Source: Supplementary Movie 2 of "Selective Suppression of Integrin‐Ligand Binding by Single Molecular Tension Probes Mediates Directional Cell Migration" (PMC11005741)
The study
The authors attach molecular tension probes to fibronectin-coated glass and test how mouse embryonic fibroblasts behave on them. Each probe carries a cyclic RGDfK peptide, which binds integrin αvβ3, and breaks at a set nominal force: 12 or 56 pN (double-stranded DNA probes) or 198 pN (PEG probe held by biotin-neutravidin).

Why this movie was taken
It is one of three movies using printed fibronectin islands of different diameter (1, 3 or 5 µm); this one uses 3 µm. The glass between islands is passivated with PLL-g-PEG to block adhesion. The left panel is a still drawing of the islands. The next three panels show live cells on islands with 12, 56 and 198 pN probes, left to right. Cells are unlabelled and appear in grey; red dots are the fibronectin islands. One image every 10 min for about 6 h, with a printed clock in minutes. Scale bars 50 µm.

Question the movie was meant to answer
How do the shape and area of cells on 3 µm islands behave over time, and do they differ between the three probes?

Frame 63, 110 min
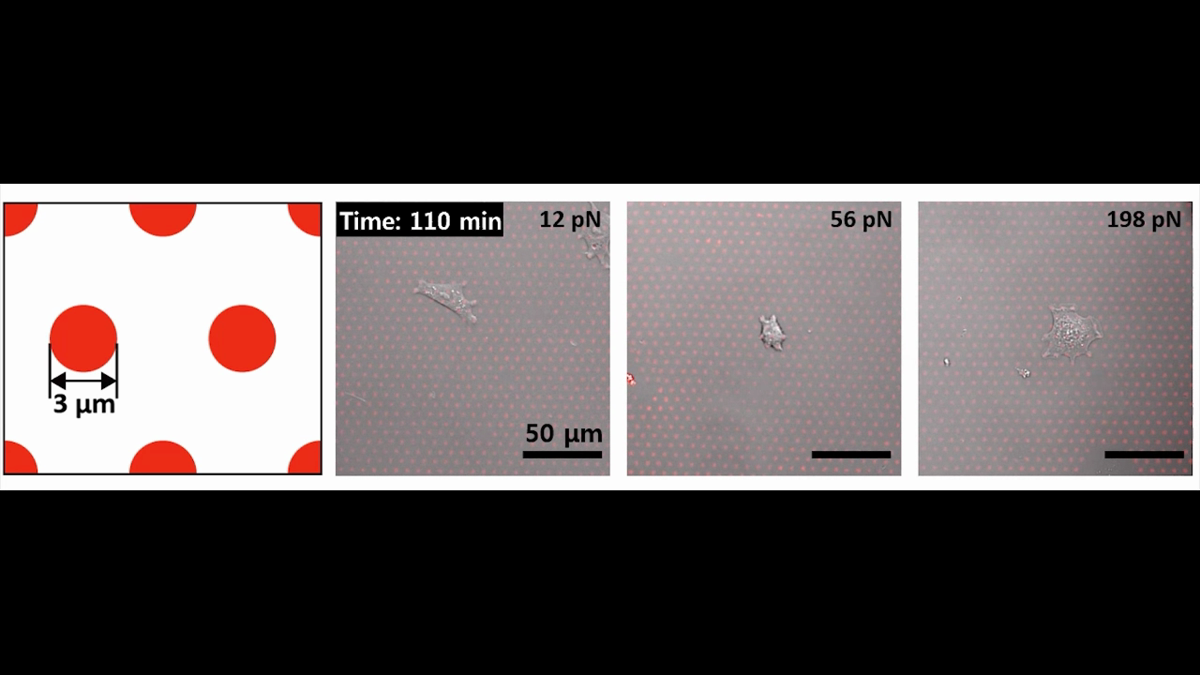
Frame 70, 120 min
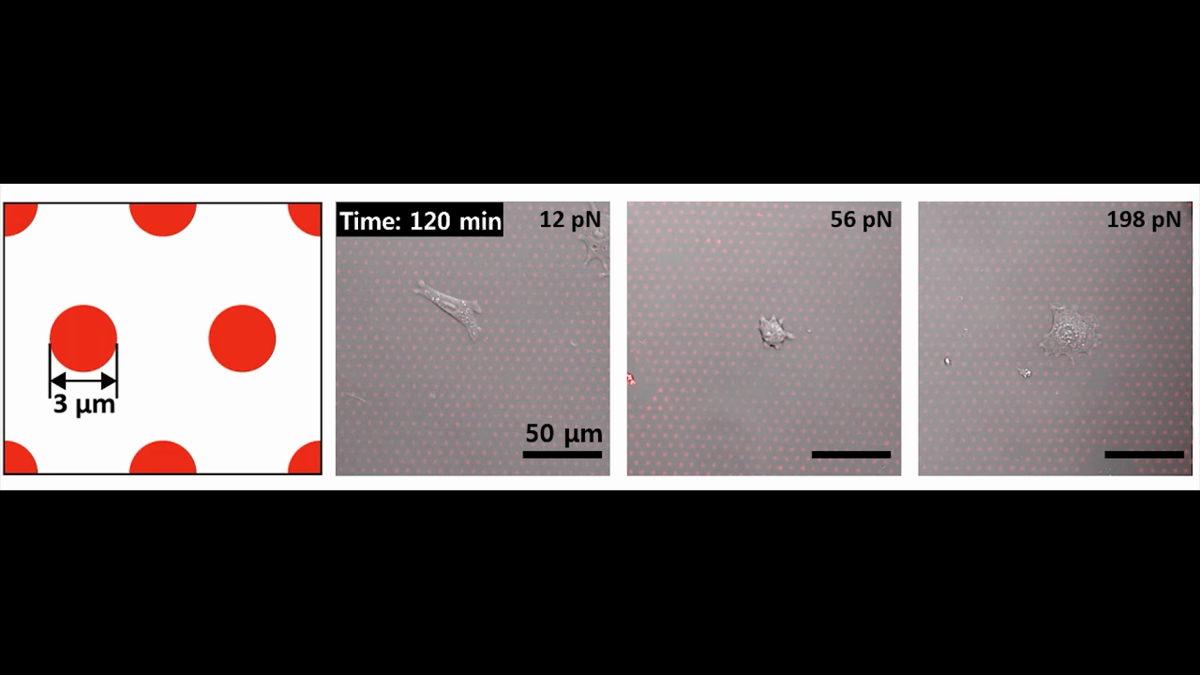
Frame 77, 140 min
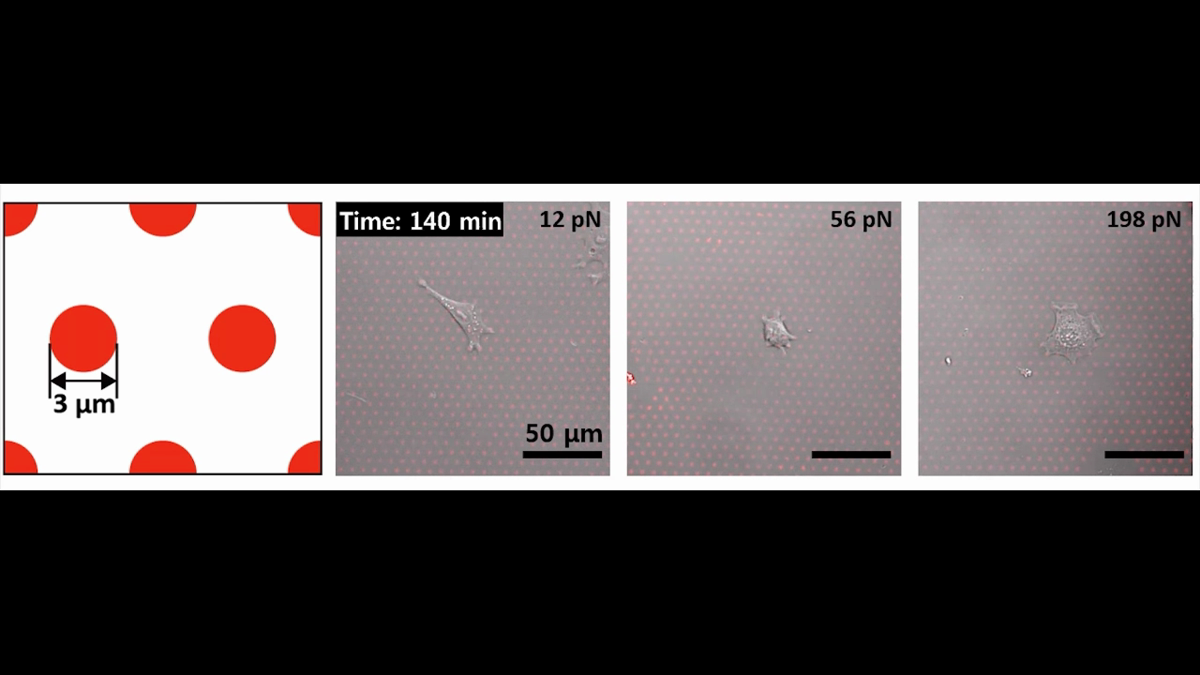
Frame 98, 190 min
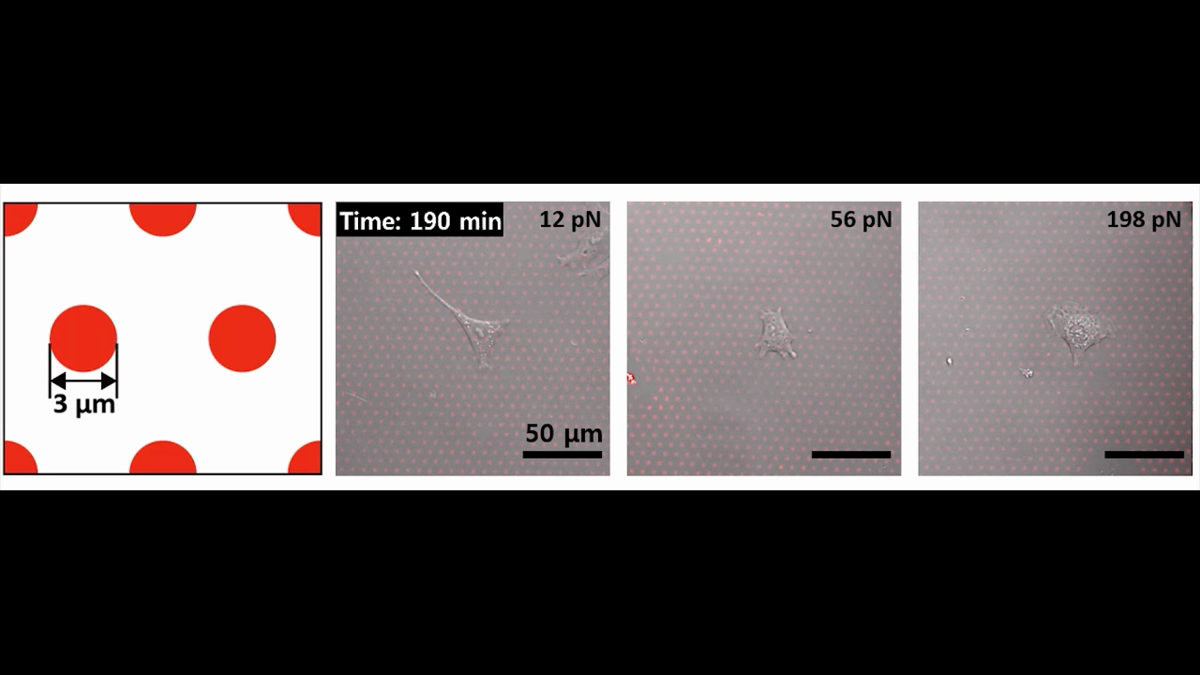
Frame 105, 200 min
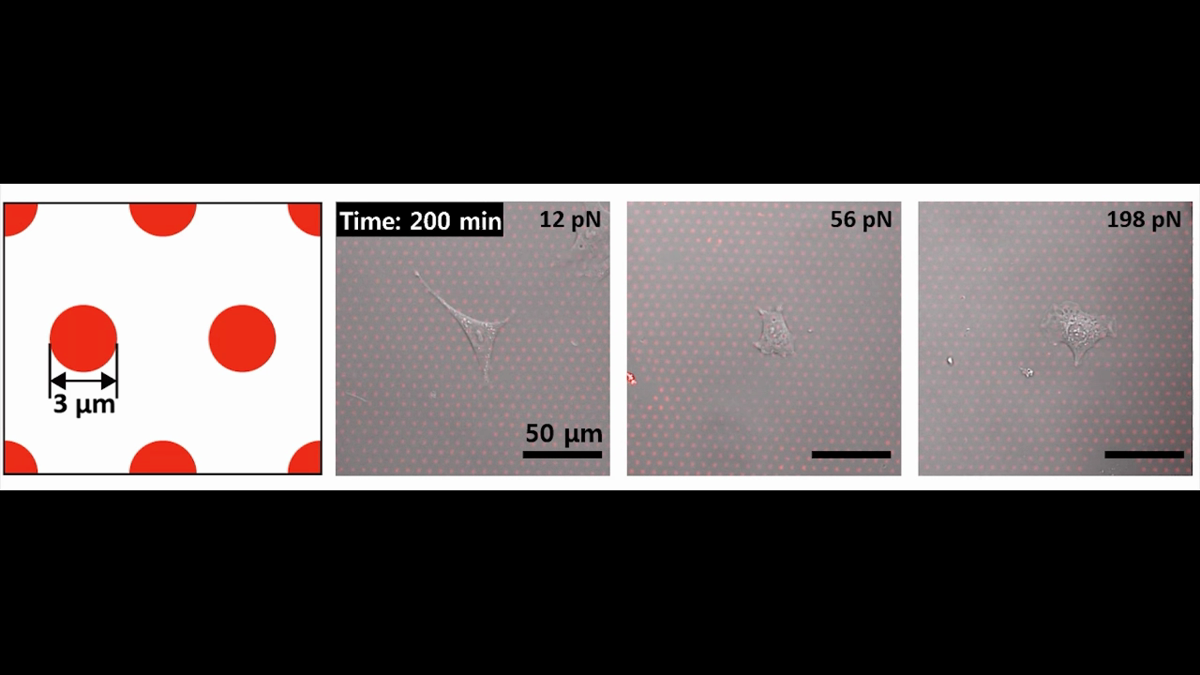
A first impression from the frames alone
The longest, thinnest arms and some long-held tips occur on the weakest probe. Seen: the tail thins to a narrow process whose tip stays near one site from about 150 to 280 min, and the lower arm thins to a thread by 290 min while its tip holds to the end. The final span exceeds that of the other two cells. From the background and earlier notes, a 12 pN limit was expected to weaken attachment. Inference: thin threads may carry too little force per bond to break probes, so a weak-tether surface could select long, low-load contacts. Exposed or cell-secreted fibronectin is an equally plausible explanation, and this is one cell.

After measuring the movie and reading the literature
Long thin arms are not weak-probe specific
One fibroblast on the weakest probe grows long thin arms whose tips hold for one to two hours, but so did 1 of 6 followed cells on each of the two stronger probes, so these movies give no evidence that the weak probe causes them.

The claim that weak probes favour long thin arms needs a difference between probes across cells, and force or probe-loss data at the tips. The second kind was not recorded. The first can be checked only roughly, and came out against the claim: narrow processes on a cell spanning at least about 90 um occur in 1 of 6 followed cells on 12 pN, 1 of 6 on 56 pN, 1 of 6 on 198 pN and 1 of 1 on bare fibronectin.

The event itself is real. The 12 pN fibroblast elongates and its rear tip stays at one site from about 150 to 280 min while the body moves away, leaving a process about 1-1.6 um wide. At 290 min the tip forks, and by 350 min it lies about 7 um away, roughly one island spacing. A lower arm holds its tip from about 270 min to the end. Pattern drift is under 1 px. The span is 106 um, against 91 um on 198 pN and 54 um on 56 pN.

Elsewhere, a 198 pN cell on 5 um islands spans about 161 um with a thin tail, and on uniform coating a 56 pN cell spans about 135 um with a rear tip within about 5 um for some 90 min. The 198 pN cell in this movie keeps its lower apex within about 5 um for some 170 min, though it is broader. Supplementary Fig. 4B shows slender cells on 56 and 198 pN and a compact one on 12 pN; 4C a spindle on 12 pN.

Some evidence goes the other way. The 12 pN arms are the thinnest measured. A cropped neighbour in the same panel also grows long thin processes late. The other 12 pN cells, 0 of 5, are weak negatives: one is on 1 um islands where no probe gave long arms, and two were sampled only to about 180 min. A modest probe effect, or a local surface difference in this field, is not excluded.

The simplest account is an ordinary contractile fibroblast leaving a held contact on a sparse array (about 75%, mechanism inferred). The authors state that at low probe density most integrins still bind fibronectin directly, so adhesion here need not run through 12 pN bonds. One tip ends where no printed island is detectable, one of 11 gaps against 504 islands, but its arm kinks at a normal island 6 um behind, so the anchor is unresolved.

In PMC9719539, 12-33 pN RGD tethers did not trigger the elongated shape. Measuring arms in the authors' 30 or more cells per condition would settle the question.

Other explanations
1. Holding through fibronectin not governed by the probe (about 50% for the lower arm; compatible with the best explanation). FOR: probes hang on a biotinylated anti-fibronectin antibody and the authors state that at low probe density most integrins still bind fibronectin directly. The lower tip (1 of 3 tips of this cell) rests where no printed island is detectable (contrast -2.2, typical 11.5; 11 gaps against 504 islands; gap present before the cell arrives). AGAINST: the arm crosses a normal island at about (487,423), 6 um behind the tip, with a fork and kink there; the tail tip lies between two bright islands. No secretion or blocking data.
2. Weak-tether surface selects long low-load contacts (first reader's inference; about 5%). FOR: thin arms on this cell and a cropped neighbour. AGAINST: 0 of 5 other followed 12 pN cells (only 2 fair negatives), longer arms on strong probes, diffuse probe loss under 12 pN cells in Movie 4 and Fig. 3. Untested: force and probe loss at the tips.
3. Reduced FAK signalling delays tail release (about 10% as contributor). FOR: low FAK phosphorylation on 12 pN; one process in the 12 pN + inhibitor cell. AGAINST: the tail did shift at 290 min; the untreated 12 pN cell in Movie 8 is compact.
4. Local surface difference in this field, e.g. less probe or passivation than elsewhere (about 15%). FOR: both cells in this field have thin arms. AGAINST: none direct; untestable, probe density is not shown.
5. Neighbour contact stretches the cell (about 5%): the neighbour reaches the right arm only at about 310-340 min, after the other arms formed.
6. Imaging artefact (under 3%): drift below 1 px; arms continuous over many clock steps.

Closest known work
Nearest opened: PMC11005741 (source): same system; area, adhesions and migration rise with probe strength; long-armed cells pictured on several probes. What is left as new: only that one 12 pN cell also makes them, with the tip timings given here. 
PMC9719539 (passages opened): RGD tethers; elongated irregular cells on RGD-54 pN, no shape switch with 12, 23 or 33 pN, few ruptures on 12 pN. Differs: no fibronectin beneath, other cells, about 1 h. It argues against a 12 pN RGD tether itself promoting elongation. 
PMC5109487 (passages opened): 12 pN tethers rupture evenly across the contact area, inside and outside focal adhesions. Differs: 12/54 pN mixture, CHO cells, arms not measured. 
PMC7407199 and PMC7463699 (abstracts in search only): elongated fibroblasts without lamellipodia; FAK in stabilising the cell rear. Leads, not opened.

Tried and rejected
Drift as cause of held tips: rejected. Neighbour pulling: too late. DIC widths work for thin arms only and fail where the arm is wide or curved (Movie 3 198 pN frame 158); movies differ in scale. A global lattice fit mis-placed rows at y about 340-350 and cut off the lower-tip row; replaced by a neighbour-based gap finder, which may count a gap under the early cell and two under the printed label. Tip positions, spans and the per-probe count were read by eye, not blind, from sampled frames. Against my reading: thinnest arms and, in this movie, longest span on 12 pN; a second 12 pN cell in the panel with thin processes; only 2 fair negatives among the other 12 pN cells. Not possible from the movies: recoil, probe loss at tips, integrin blocking, many-cell statistics. Six literature searches found no paper reporting longer arms on weaker tethers; not proof of absence.

